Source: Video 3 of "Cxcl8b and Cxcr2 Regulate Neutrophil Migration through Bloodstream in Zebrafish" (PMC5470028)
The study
The authors injure the tails of anaesthetised zebrafish embryos (about 56-58 hpf), severely (fin plus a small piece of caudal muscle) or mildly (fin only), and test what the chemokines Cxcl8a and Cxcl8b and the receptor Cxcr2 do in neutrophil migration.

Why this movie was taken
It is one of a set comparing circulating neutrophils after severe damage. By the legend, this embryo was injected with Cxcl8a morpholino at the 1-cell stage; the main text describes Videos 2 and 3 differently, as uninjured controls, so the treatment is not fully certain. Embryos are Tg(BACmpx:GFP)i114 x Tg(fli1a:EGFP)y1: neutrophils and blood vessels are both green. Single panel, a zoom of the caudal hematopoietic tissue. The printed clock runs from 00:00:00 to 00:05:06 over 35 frames, about 9 s apart (methods state 10.5 s). Hours after injury and scale are not given.

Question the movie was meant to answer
Are neutrophils seen travelling in the vessels of this embryo during the recording, and if so, how many?

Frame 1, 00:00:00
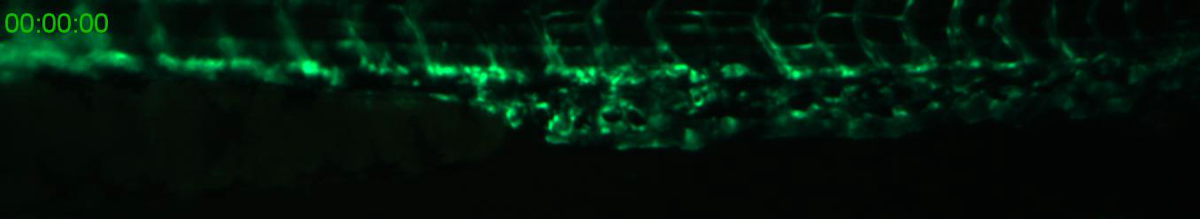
The caudal hematopoietic tissue is this embryo's main neutrophil reservoir at this age, a honeycomb of venous sinusoids between the dorsal aorta and caudal vein. Its endothelium, marked by fli1a:EGFP, forms the meshwork just behind the yolk extension, with intersegmental vessels rising between the somites above it. Neutrophils carry mpx:GFP, so they share the vessels' signal; the compact bright bodies crowded in the meshwork are probably neutrophils, although overlapping vessel walls could look similar.

In other work, Cxcl12–Cxcr4 signalling holds neutrophils in this tissue, while Cxcl8 acting through Cxcr2 draws them out. They can then crawl through tissue toward a wound or enter the blood. The experiment asks whether severe damage still puts neutrophils into circulation, probably with Cxcl8a knocked down, though this embryo may be an uninjured control.

At the start, the reservoir looks well populated and the vascular network intact. A bright elongated patch lies along the axial vessels above the yolk extension, but it could be a neutrophil or blurred endothelium. A still cannot show flow, so no cell can yet be called circulating. Displacement along a vessel would be the evidence, and freely flowing cells could cross the field between frames about 9 s apart.

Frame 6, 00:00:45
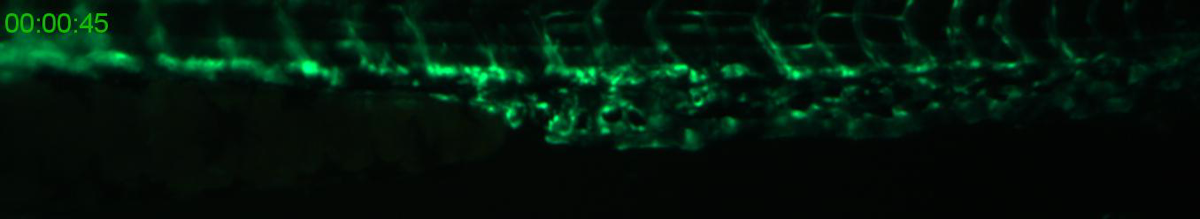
A neutrophil is probably riding the vein toward the head. A signal stands out at the front of the sinusoid meshwork at 0:18, then in the vein above the rear of the yolk extension at 0:27, and farther forward at 0:36 and 0:45. It advances about one to one and a half body segments per sample, always headward, as blood returning through the vein would carry it. It looks smeared or double in some samples, so it is either one cell moving while it is imaged or two close together. I count it as one.

This is far faster than crawling: wound-bound neutrophils average about 15 µm per minute in other zebrafish work (PMC10427629), less than a segment in a minute. It is also much slower than the 400–500 µm per second modelled for this venous plexus at 42 hpf (PMC6026200), so the cell may be rolling on the wall or riding a sluggish stream. Whether it left the reservoir here or arrived through it was not visible.

Most bright bodies in the meshwork, and the compact one above the yolk extension, keep their places.

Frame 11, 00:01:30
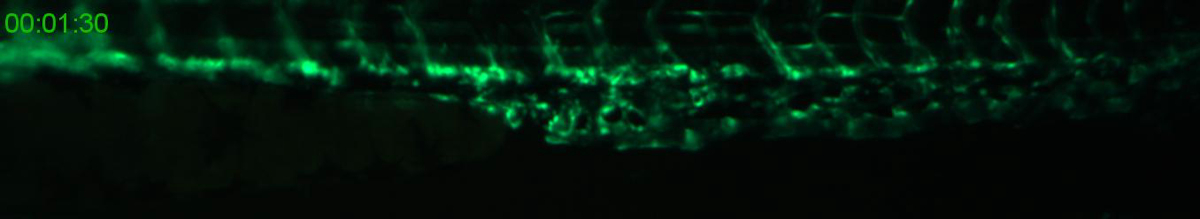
The travelling cell leaves toward the head. At 0:54 its smeared signal lies along the front part of the axial vessels, at 1:03 it sits at the head end of the view, and by 1:12 it is gone. It has covered one and a half to two segments per sample, slightly faster than before, so blood flow is probably carrying it out through the vein. The count of neutrophils seen travelling is therefore one, if the two close signals were a single cell.

No second cell follows it by 1:30. The compact bright body above the yolk extension has not moved, which separates it clearly from the traveller: it is either fixed fli1a:EGFP endothelium or a neutrophil firmly arrested on the wall.

The passage shows that circulation is open and that at least one neutrophil is in it. It does not show when that cell left its niche, and one passage cannot tell Cxcl8a loss from a control.

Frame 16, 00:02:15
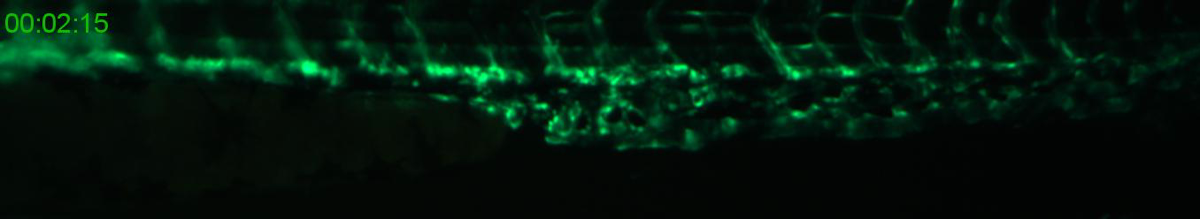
The vessels go quiet after the passage: between 1:39 and 2:15 no mpx:GFP cell can be followed leaving the sinusoid meshwork, entering an intersegmental vessel or moving along the axial vessels. The count of visibly travelling neutrophils stays at one.

The bright body above the yolk extension has held its place and outline for 135 s. A neutrophil crawling at about 15 µm per minute (PMC10427629) would have covered some 30 µm by now. That makes a fixed endothelial thickening somewhat more likely, though a neutrophil firmly arrested on the vessel wall is still possible. Most bodies in the meshwork also keep their arrangement, so many may be overlapping vessel walls or resting neutrophils.

Traffic of this kind is thus intermittent: a cell passes, then the vein stays empty of visible cells for a minute or more. Cells moving at full flow could still be missed between samples.

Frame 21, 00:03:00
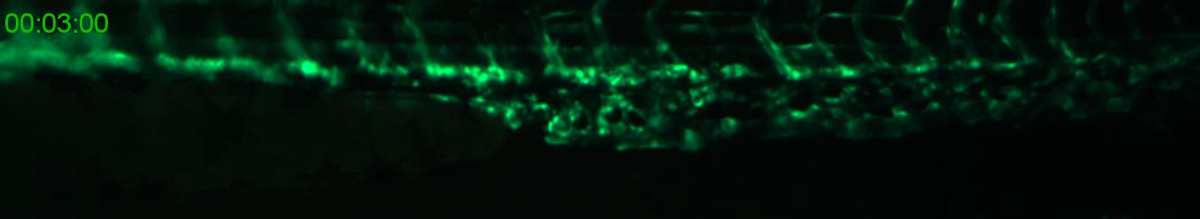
A second neutrophil comes into view at 3:00, as a faint streak along the ventral edge of the plexus near the rear of the field, where the caudal vein runs. It arrives from farther toward the tail, so it was probably already in the blood rather than released from the meshwork in view.

Two brief signals precede it in the rear of the tail: one in the plexus at 2:33 that fades over the next samples, and a fainter streak along the axial line at 2:42. The latter could be the same cell going down the aorta before turning back in the vein, but they do not link into a path, so I do not count them. A compact spot also appears beside the axial vessel at 3:00; it is away from the ventral vein and its identity is uncertain.

The bright body above the yolk extension is still in place. With the earlier passage, two neutrophils have now been seen in the vein, although at 3:00 the second shows only one position.

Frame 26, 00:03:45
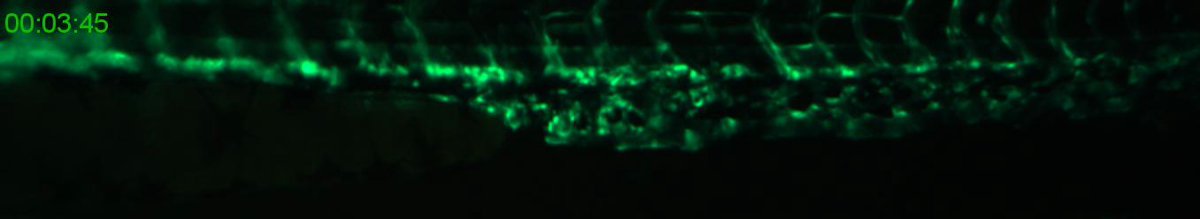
The second neutrophil now crosses the whole caudal hematopoietic tissue in the caudal vein, moving toward the head. It lies along the ventral edge of the plexus at every sample from 3:09 to 3:36, usually drawn out into a streak, and reaches the front of the meshwork at 3:45 as a compact bright body. Its first step covers three to four segments, later ones about one to two. Slowing as it reaches the denser front sinusoids would fit a narrower or more winding path, or contact with the wall.

This is an intravascular journey: the cell stays on the venous route, moves one way and outpaces any crawling neutrophil. It passes through the reservoir without visibly stopping for longer than a sample, and no cell is seen leaving the meshwork to join it. The count of travelling neutrophils is two.

The compact body and the more anterior elongated segment above the yolk extension keep their positions; the latter, continuous with the vessel line, is probably endothelium.

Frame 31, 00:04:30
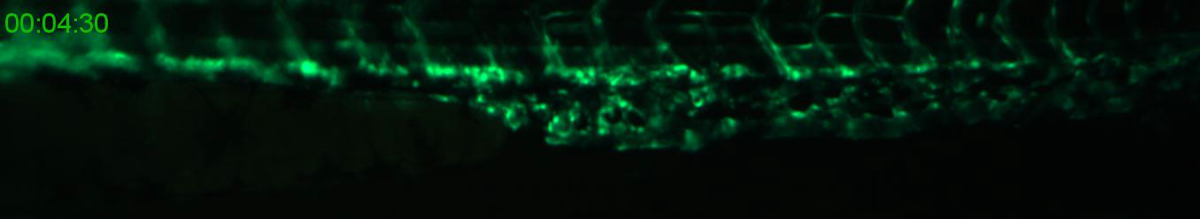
The second neutrophil leaves the caudal hematopoietic tissue for the vein above the yolk extension. At 3:54 its smeared signal lies in the front sinusoids, at 4:03 it is in the vein just ahead of them, and fainter signals at 4:12 and 4:21 continue headward along the route the first cell took. By 4:30 it cannot be seen. It dims most where it lies against bright fli1a:EGFP endothelium, so losing sight of it does not mean that it stopped.

Both travellers thus follow the venous return toward the heart, away from the tail. A cell going this way is not heading straight for the wound; blood-borne neutrophils would have to come round again through the aorta to reach it. In other work, neutrophils from this tissue used both blood and tissue routes after tail transection (PMC10427629).

The compact body above the yolk extension stays fixed. The count remains two.

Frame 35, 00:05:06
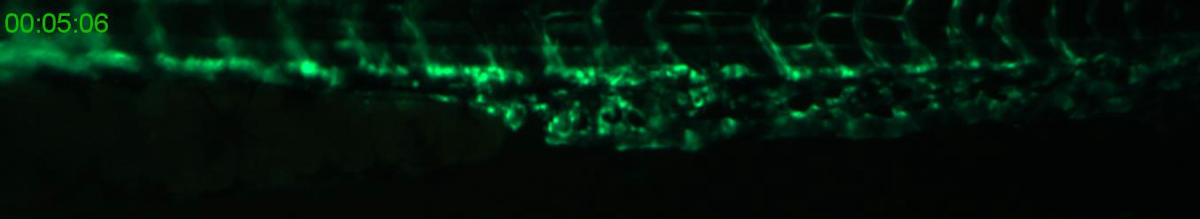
Neutrophil traffic ends with one ambiguous sign. At 4:48 a signal appears for a single sample at the head end of the axial vessels, where the first cell left the field. It could be the second cell leaving late, or a third passing there, but one position is not a path. The count of neutrophils followed along the vein stays at two in about five minutes.

Slower change is visible as well. At the front of the meshwork a thin GFP-positive body has stretched headward into the dark vein lumen, by roughly a third of a segment since about 3:30. That pace fits a neutrophil crawling on the wall, though a moving endothelial process is possible.

The compact body above the yolk extension never moved. At 15 µm per minute (PMC10427629) a crawling neutrophil would have covered about 75 µm, so this is fixed endothelium or a firmly arrested cell.

Wound recruitment in zebrafish unfolds over hours, and the time after injury is unknown, so this rate describes one short window.

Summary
The caudal hematopoietic tissue holds neutrophils among venous sinusoids. In other work, Cxcl12–Cxcr4 retains them there and Cxcl8–Cxcr2 helps release them toward wounds, by crawling or through the blood. Here mpx and fli1a both drive GFP, so a neutrophil in a vessel is recognised mainly because it moves against a fixed endothelial pattern.

Two signals do so. From 0:18 to 1:03 one passes from the front of the meshwork along the vein above the yolk extension and out toward the head. From 3:00 to 4:03 a second enters from the tail, follows the caudal vein along the ventral edge of the plexus and leaves at its front; fainter signals continue its route to 4:21. Each usually shows for one sample per place, often as a streak, and both move headward, as venous blood does. They advance about one to four body segments per sample, far beyond crawling but well below the 400–500 µm per second modelled for this plexus at 42 hpf (PMC6026200).

The vessels and most bright bodies stay put apart from a slight drift. Small bodies in the meshwork shift and change shape slowly.

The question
Yes: neutrophils are seen travelling in the vessels. I count two, one with strong support and one with good support. The authors' annotated copy of this recording marks only the second, from 3:00 to 4:03. The first is fainter, but it advances through six consecutive samples in one direction along the same vein; its occasional double signal could be two close cells. Isolated signals at 2:33, 2:42 and 4:48 do not form paths and are not counted. Cells at full flow could pass unseen, so two is a minimum if both tracks are cells.

Neither is seen leaving the niche. The second was already in a vessel when it entered the view, so this is evidence of circulation rather than of local release. An annotated recording of another embryo with the same number of frames marks two cells. With one embryo per recording and uncertain treatment, such counts cannot show what Cxcl8a loss does.

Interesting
First, the second cell takes a step of three to four segments in the rear of the plexus and then smaller ones. It may brush the vessel wall or meet a narrower path in the front sinusoids. The uneven pace is fairly certain, the cause is not. Faster imaging with labelled red cells would compare its speed with flow.

Second, a GFP-positive body at the front of the meshwork stretches into the vein lumen between about 3:30 and 5:06, at a pace that fits crawling, and bodies in the meshwork loops shift gradually. These could be neutrophils patrolling sinusoid walls or endothelium reshaping. The movement is fairly certain, the identity is not. Separate colours for neutrophils and endothelium would decide.

Third, the compact body above the yolk extension and the small spot in the vein region near the rear of the yolk extension are present and fixed throughout. They may be vessel junctions or arrested neutrophils. A red neutrophil reporter and longer imaging would distinguish them.

